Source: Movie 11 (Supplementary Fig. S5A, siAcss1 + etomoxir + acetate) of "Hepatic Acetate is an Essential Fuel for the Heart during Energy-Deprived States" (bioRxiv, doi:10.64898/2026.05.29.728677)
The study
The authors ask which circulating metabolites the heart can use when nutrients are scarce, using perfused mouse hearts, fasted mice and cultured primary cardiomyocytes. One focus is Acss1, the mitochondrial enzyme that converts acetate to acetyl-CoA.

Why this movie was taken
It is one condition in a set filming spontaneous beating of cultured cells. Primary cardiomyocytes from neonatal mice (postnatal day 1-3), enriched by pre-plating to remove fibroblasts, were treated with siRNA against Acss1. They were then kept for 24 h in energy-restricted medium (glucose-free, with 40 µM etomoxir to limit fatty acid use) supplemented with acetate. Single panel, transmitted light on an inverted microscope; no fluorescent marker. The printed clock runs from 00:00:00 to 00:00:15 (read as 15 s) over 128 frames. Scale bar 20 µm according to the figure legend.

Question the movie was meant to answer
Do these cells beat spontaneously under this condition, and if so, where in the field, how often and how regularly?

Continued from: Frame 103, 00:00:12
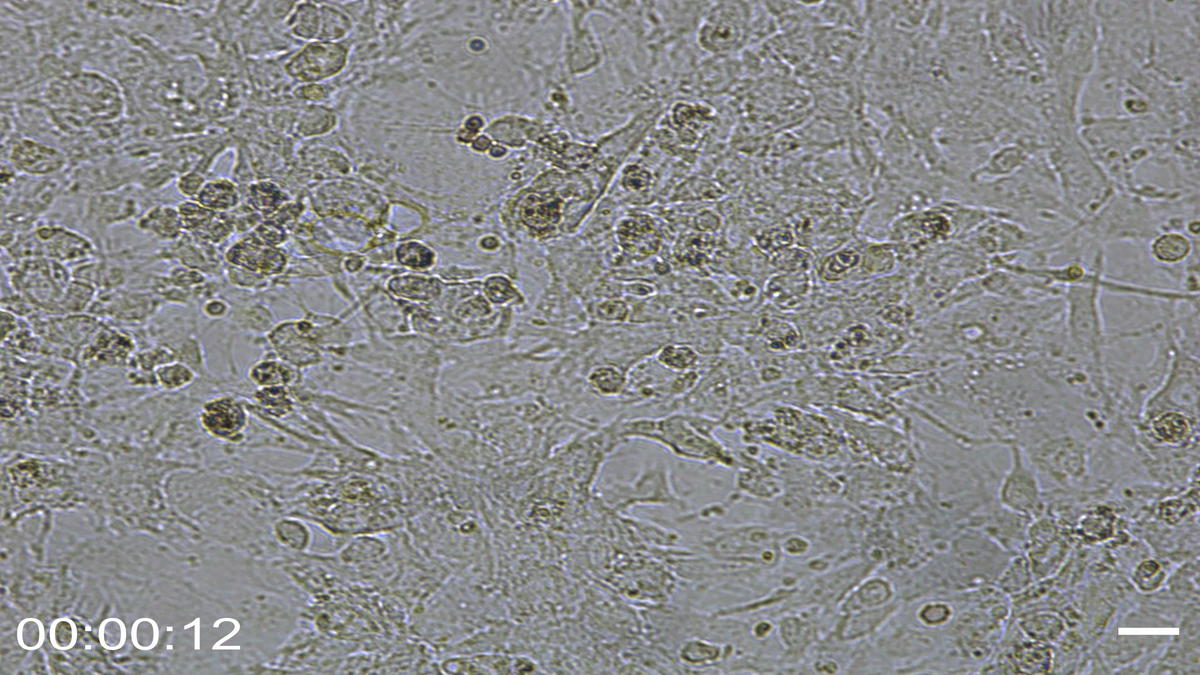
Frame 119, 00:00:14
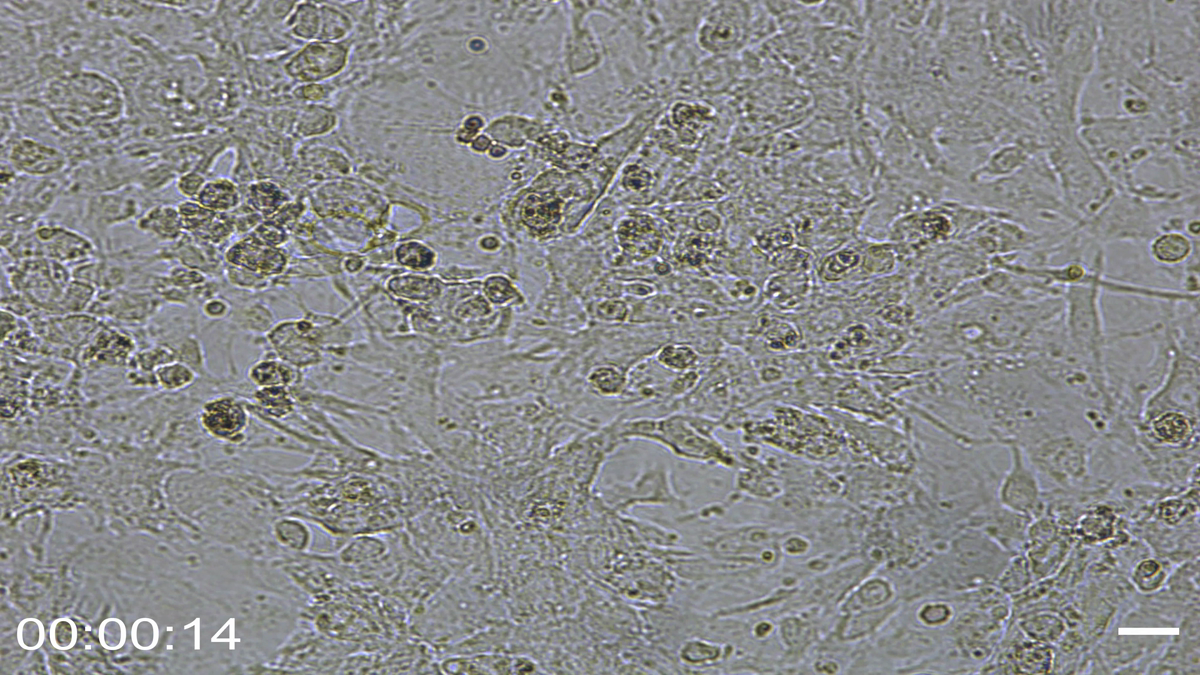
The first cell that twitched, the thinly spread one at the field margin, fires again at about 13.4 s, almost 13 s after its first twitch. Its thin arm is pulled toward its granular body by about 0.5 µm over the same path, and the body again moves most about 0.2 s after the arm does. That lag, near 70 µm/s along the cell, would suit a wave of calcium released from one store site to the next [PMC13754233] better than an action potential, which reaches the whole cell almost at once; this is a guess without a calcium dye. No neighbour follows it, and the joined rounded cells and the layer around them keep their spacing.

Etomoxir can inhibit respiratory complex I, shown at 200 µM in cancer cells [PMC5892939], so its off-target effects could contribute at 40 µM. They are not enough alone: in the matched recording with control siRNA, etomoxir and acetate, most of the field beats at roughly two to three per second. The near-silence here therefore fits loss of Acss1 blocking acetate use.

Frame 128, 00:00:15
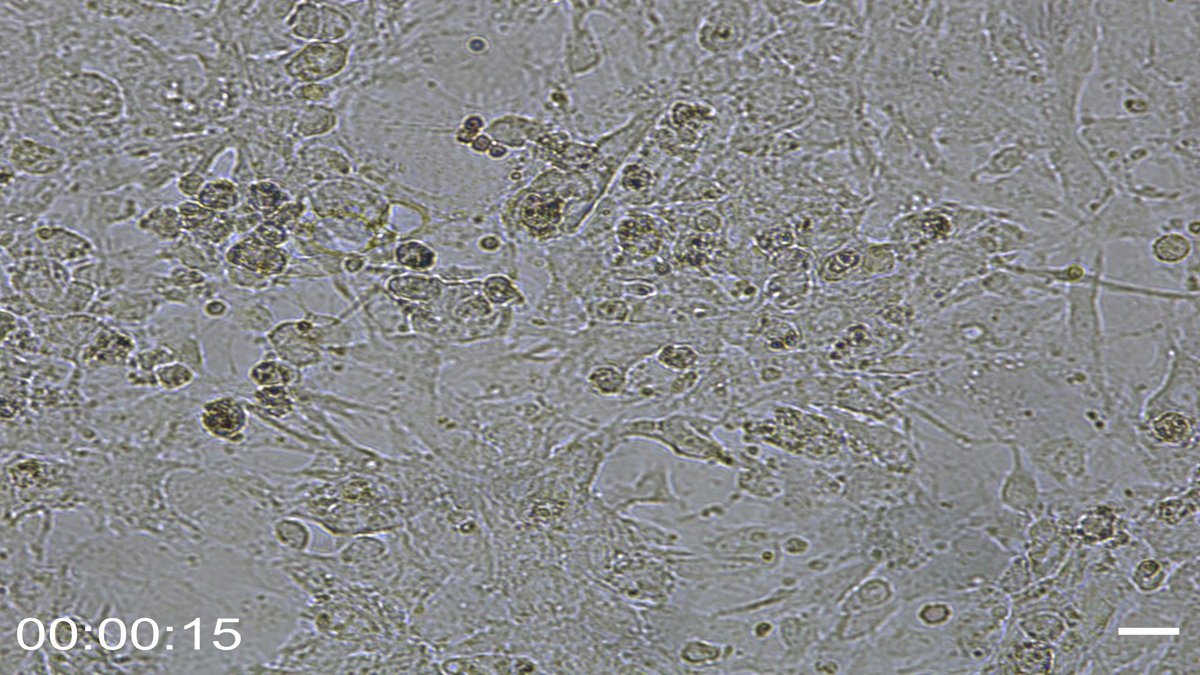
The flat cell beside the large granular cell twitches once more at about 14.3 s, about 4.6 s after its third, and the layer is otherwise at rest as the recording ends. Its four twitches, roughly 1, 5, 9.6 and 14.3 s, make it the only site with a recognisable rhythm, about 13 a minute. Counting the other sites, I find about ten weak twitches at six places in fifteen seconds, each confined to one cell or its immediate surroundings. The dark rounded cells and the processes beside them never contract visibly.

The cells thus fail to beat together but are not all arrested. Holding shape proves only attachment, whereas the twitching cells must still be excitable or releasing calcium. In a matched recording, Acss1-knockdown cells given glucose beat across most of their field; pyruvate enters the TCA cycle without Acss1 or CPT1, so the knockdown alone does not stop beating. Acss1-knockdown cells in etomoxir without acetate are nearly still, as here. Too little acetate-derived acetyl-CoA is the likeliest cause, though one field per condition and no ATP reading leave it unproved.

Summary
Cultured neonatal mouse heart cells normally contract when depolarisation admits calcium, the sarcoplasmic reticulum releases more, and myosin pulls on actin; gap junctions spread the beat. Contraction and calcium removal both consume ATP. With glucose absent and etomoxir limiting long-chain fatty acid entry into mitochondria, acetate could supply acetyl-CoA, but its activation there needs Acss1, the siRNA target.

From 00:00:00 to 00:00:15, the layer never beat together. Single cells did twitch, weakly and far apart. A thinly spread cell at the field margin shortened by about 0.5 µm at 0.7 and 13.4 s. A flat cell beside the large granular cell pulled in by about 0.1 to 0.2 µm at about 1, 5, 9.6 and 14.3 s. Other sites moved once each: the opposite margin at 3 s, the margin near the first cell at 6.1 s, the lower sheet at 7.2 s and the upper layer at 12.1 s. Each recovered within a few tenths of a second and none recruited its neighbours. Dark rounded cells showed no contraction, and nothing detached.

Some myocytes therefore remain alive and able to contract, while rate, force and spread have nearly collapsed. ATP shortage could cause this through excitability, calcium cycling, crossbridges or coupling, but nothing here measures those steps.

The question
These cells beat spontaneously only as rare, isolated twitches: about ten in 15 s, at six places scattered across the field and along its margins. Only the flat cell had a rhythm, with intervals of 3.9, 4.7 and 4.6 s, about 13 beats a minute. The other cells fired once or twice, and the sites were not synchronised. Movements much below 0.1 µm would be missed. In the matched recordings, control-siRNA cells in etomoxir and acetate beat over most of the field at roughly two to three per second, and Acss1-knockdown cells in glucose also beat widely. Control-siRNA cells in etomoxir alone, and Acss1-knockdown cells in etomoxir alone, showed no widespread beating. So acetate restores beating only where Acss1 is not targeted, within the limits of one field per condition.

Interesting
1. The marginal cell's arm moved before its body in both twitches, at roughly 70 µm/s. This may be a calcium wave from an overloaded or unstable store, not a conducted beat; my confidence is low, because the body may simply be stiffer. Calcium imaging, with and without ryanodine, would test it.

2. Twitches never spread to the rest of the layer. Gap junctions may have closed, neighbours may be held at rest by KATP channels, or fibroblasts may separate the myocytes. I am moderately confident that the cells fire independently, not of the reason. Dye transfer, glibenclamide, and troponin and vimentin staining would separate these.

3. Many rounded cells are dark and granular beside well-spread neighbours, some of which can still contract. The dark cells may be dead or hypercontracted myocytes, and their granules could be lipid droplets left when fatty acid oxidation is blocked; confidence is low, since condensed cytoplasm or autophagic vesicles look the same. A viability dye with BODIPY and LC3 staining would tell.

